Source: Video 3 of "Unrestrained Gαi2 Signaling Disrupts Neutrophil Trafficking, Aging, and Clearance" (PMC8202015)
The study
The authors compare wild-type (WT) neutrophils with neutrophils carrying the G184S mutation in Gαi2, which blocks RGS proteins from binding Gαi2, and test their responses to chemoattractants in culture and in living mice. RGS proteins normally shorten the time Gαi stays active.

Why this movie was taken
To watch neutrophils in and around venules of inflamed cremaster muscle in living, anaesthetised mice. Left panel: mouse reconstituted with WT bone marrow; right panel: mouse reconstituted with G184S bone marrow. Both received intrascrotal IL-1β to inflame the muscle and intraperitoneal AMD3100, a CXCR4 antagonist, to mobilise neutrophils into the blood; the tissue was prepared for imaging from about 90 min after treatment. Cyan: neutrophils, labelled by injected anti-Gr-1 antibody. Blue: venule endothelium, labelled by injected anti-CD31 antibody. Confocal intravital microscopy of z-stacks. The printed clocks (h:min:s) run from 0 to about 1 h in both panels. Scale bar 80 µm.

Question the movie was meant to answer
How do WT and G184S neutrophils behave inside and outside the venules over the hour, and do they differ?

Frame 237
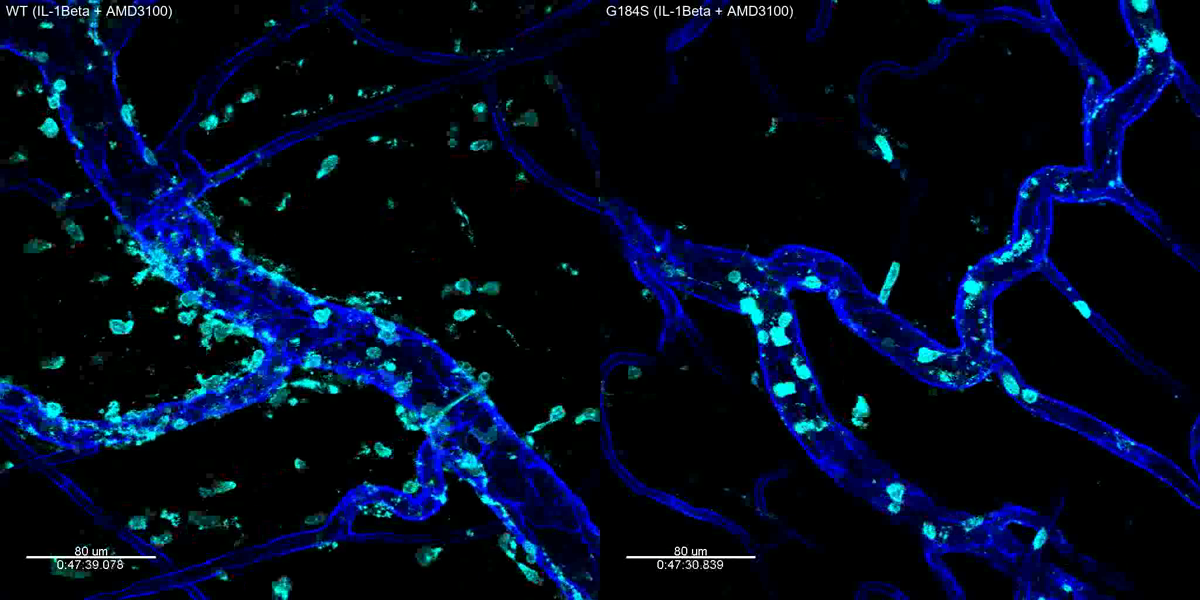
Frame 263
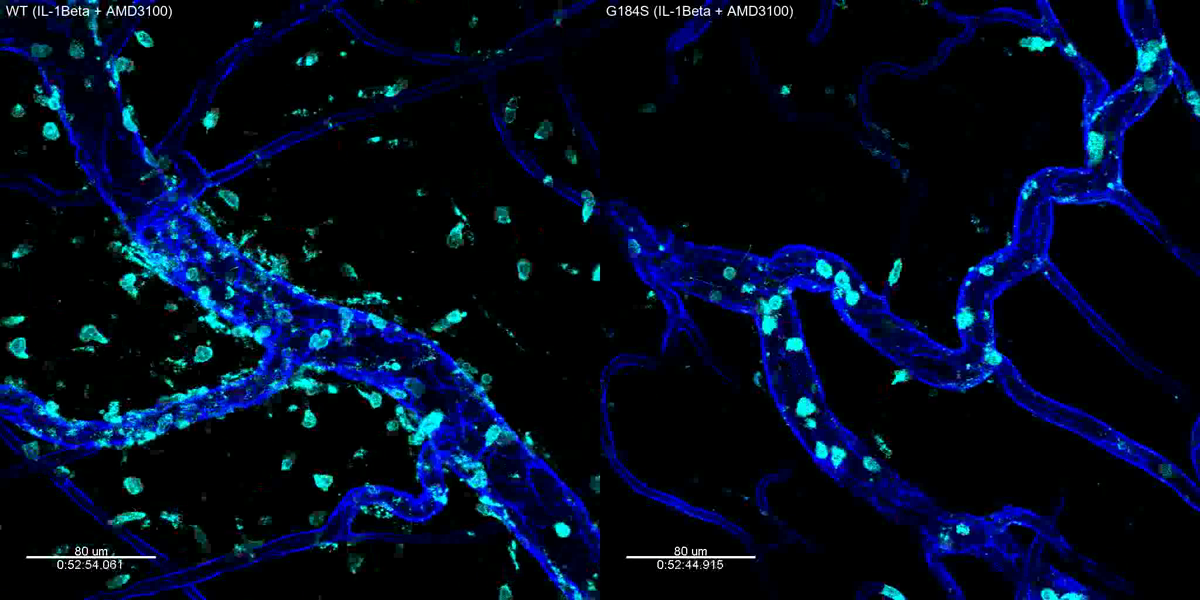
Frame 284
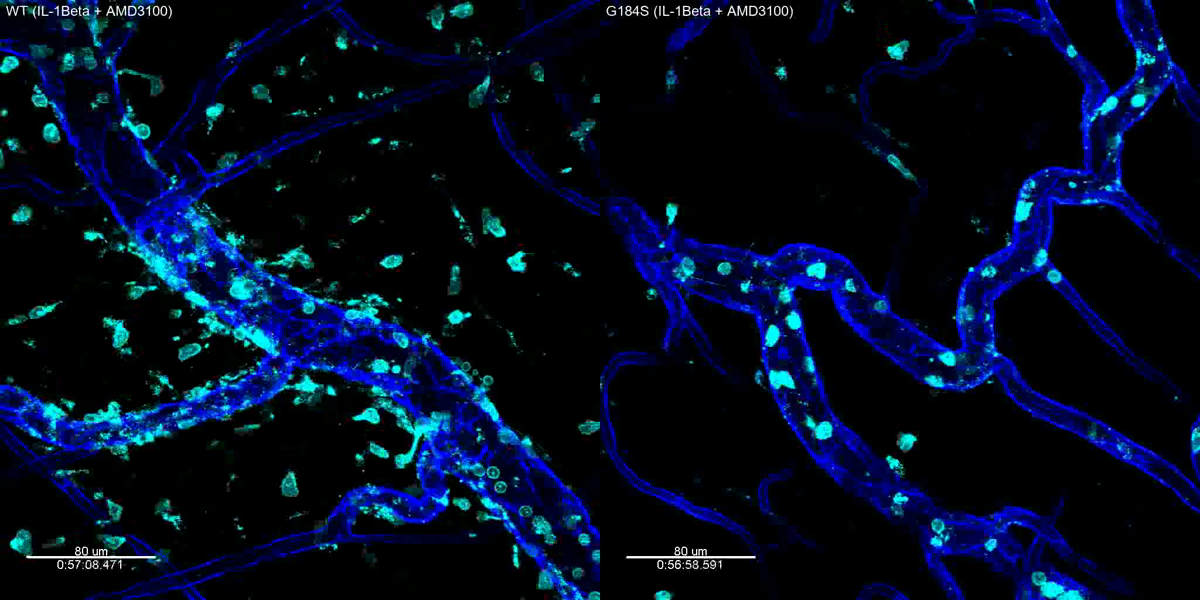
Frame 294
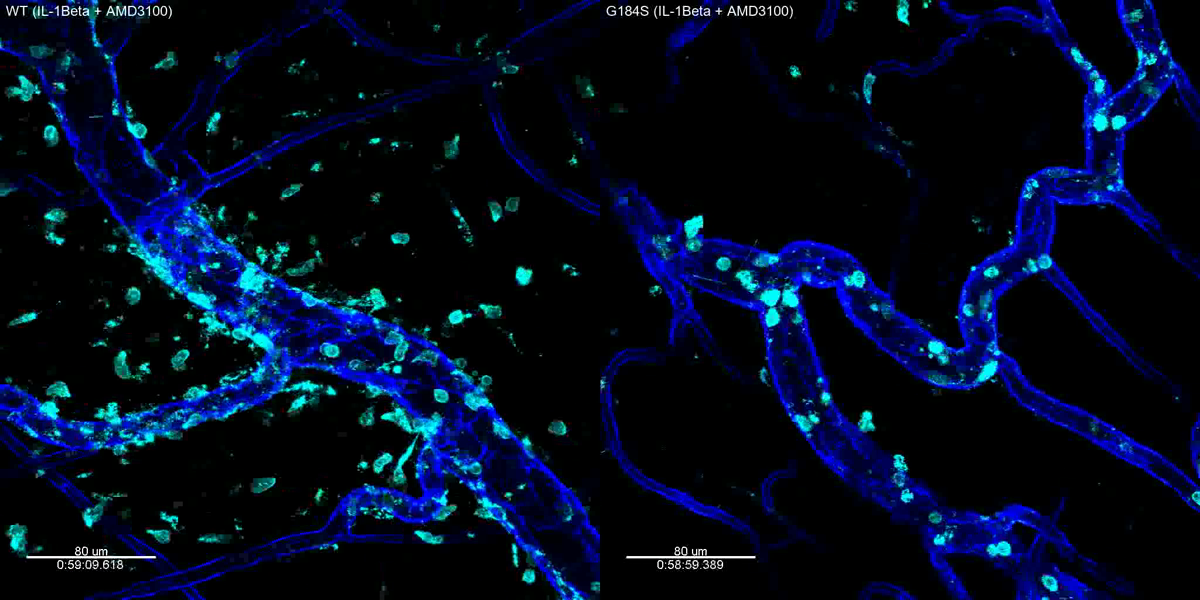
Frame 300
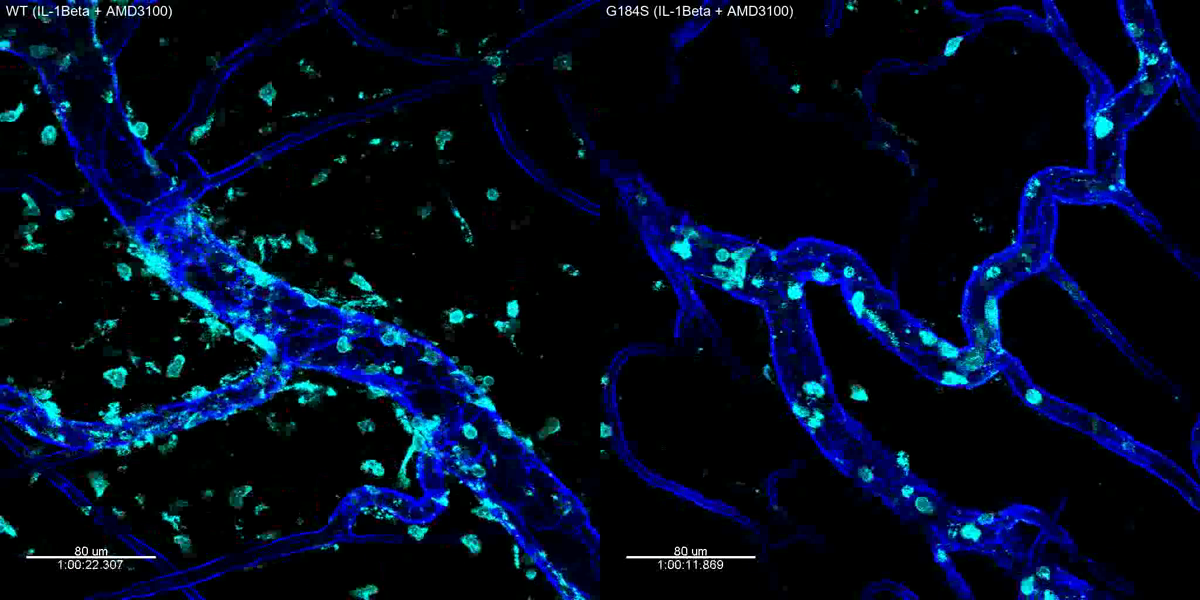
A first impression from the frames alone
A mutant neutrophil leaves the venule lumen by entering a capillary, apparently against the expected flow direction. Seen: a G184S cell moves from the loop into the capillary mouth at about 44 min, stretches along the tube, stays lodged near the mouth until about 52.5 min, then moves away from the loop. Notes 12 and 13 track it along the capillary bend, including about 60 µm in 72 s. Established: capillaries normally drain into venules, and neutrophils can crawl upstream on ICAM-1 through LFA-1. Inference: the cell either crawled retrogradely or entered a stalled or reversed segment. Its late speed is too high for ordinary crawling and suggests flow away from the venule. Lumen-to-capillary traffic could also remove mutant cells from the venule without any wall crossing. Luminal label falls while almost none appears outside, which this could partly explain.

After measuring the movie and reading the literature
Mutant neutrophil slips from venule into a capillary
In one inflamed mouse muscle, one mutant neutrophil at the opening of a capillary squeezed in, waited about eight minutes, then travelled about 190 µm away from the venule, but the movie cannot show whether it moved with or against the blood flow.

The claim that would make this striking, movement against flow, could not be tested. There is no tracer and no z-stack, and the direction of the vessel the cell approaches was not resolved (p=0.44), although the same test found direction in three larger vessels.

What is seen is one cell. Two G184S cells occupied this capillary mouth during the hour, and one of the two was followed away from it. It entered at about 43-45 min, lodged until about 52.5 min, then followed the faint CD31-lined tube for about 190 µm, ending just short of another vessel. Its sausage shape and fit to the bends favour a position inside the tube, inferred from a projection. The other cell plugged the mouth from frame 1 to 103 and vanished between stacks.

The evidence on direction is divided. Cells in the main venule move left, and the top vessel joins upstream of the mouth; if it is a tributary, the cell went up the pressure gradient. Yet 4 of 5 trackable objects on the path moved only away from the venule, including a fragment that kept advancing while the plug behind it retreated. The fifth went forward and back, and is ambiguous. Speed does not help: 25-42 µm/min exceeds 24 interstitial tracks measured here (maximum 19.4), but the paper plots interstitial G184S cells up to about 35 µm/min, and one of my steps may hide a dropped stack. In a second capillary, 2 of 3 traverses went away from the venule and 1 towards it. I therefore keep capillary entry and single-file transit of one cell in a slow or stalled segment, and leave crawling versus carriage open.

Removal of cells by this route does not explain the falling luminal label: about 3,000 px were lost, against a few hundred per cell.

No WT comparison is usable. Sixteen WT stills show no lodged sausage-shaped cell in three thin vessels, but overlying interstitial cells make this weak. The three other movies opened have no comparable mouth. No genotype effect can be claimed.

The paper text, Figure 5 and Supplementary Figures 5 and 6 do not describe capillary entry, although Figure S5B draws intravascular tracks along side branches. The nearest known work, opened, is PMC4192594: sausage-shaped neutrophils crawling to and fro in skin capillaries, with and against flow. What is left as new is one entry from a venule mouth in IL-1β-treated muscle.

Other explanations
1. Crawling with slow flow or in a stalled segment, about 32%. Fits stops, shape and speed. Not separable from 2 without tracers.
2. True crawling against flow, about 30%. For: the conditional pressure argument; known in skin capillaries (PMC4192594). Against: 4 of 5 objects and the fragment went the same way.
3. Passive carriage in a slow or intermittently stalled segment, about 28%. For: fragment; similar speeds of two cells in the upper branch (37, 42 µm/min). Against: 4 µm/min entry and long stops.
4. Extravascular cell following the capillary, about 8%. Against: tube fit and width; true interstitial cells here stray and change shape. Not excluded without z.
5. Artefact or identity swap, about 2%.
Speed does not decide: 25-42 µm/min exceeds my 24 interstitial tracks (maximum 19.4), but the paper's Figure S6B plots G184S interstitial cells at about 0.36 µm/s, up to nearly 0.6 µm/s (about 21 and 35 µm/min, read off the plot).
Cell type: RB6-8C5 can also label Ly6C, so a monocyte is not excluded.

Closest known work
PMC4192594 (opened, passages): mouse skin near S. aureus beads; Gr-1-labelled neutrophils elongated like sausages in capillaries under 10 µm, crawling back and forth, with and against flow, with capillary occlusion; CD18 and VLA-4 dependent. Same: shape, stop and go, lodging, two-way movement. Differs: bacteria; cells adhered directly from capillary blood; rare with sterile beads. Left as new: entry from a venule mouth in IL-1β-treated muscle, 1 G184S cell.
PMC10503216, PMC10651737 (not opened; titles and abstracts): crawling against flow, ICAM-2, LFA-1.
PMC5742122 (not opened): patrolling monocytes.

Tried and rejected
Flow reversal in this capillary: the track at frames 104-130 is an interstitial cell crossing the path.
Capillary exit as the cause of falling luminal label: vessel label fell from about 8,700 to 5,700 px; one cell is roughly 300-400 px (estimated), and in the second capillary 1 of 3 traverses was back to the venule. Bleaching was not separated.
Top-vessel direction by block-reversal test: null (p=0.44), while the same test detected direction in three larger vessels (0 of 300 shuffles each). These are cell movements, not plasma flow.
Fast transits: a search for one-stack bright objects mostly returned the tracked cells themselves; a separate one at frame 255 near the junction is ambiguous.
First plug's destination: a spot far along the upper branch at frame 104 is suggestive only.
My first argument that the speed is above crawling was weakened by Figure S6B.

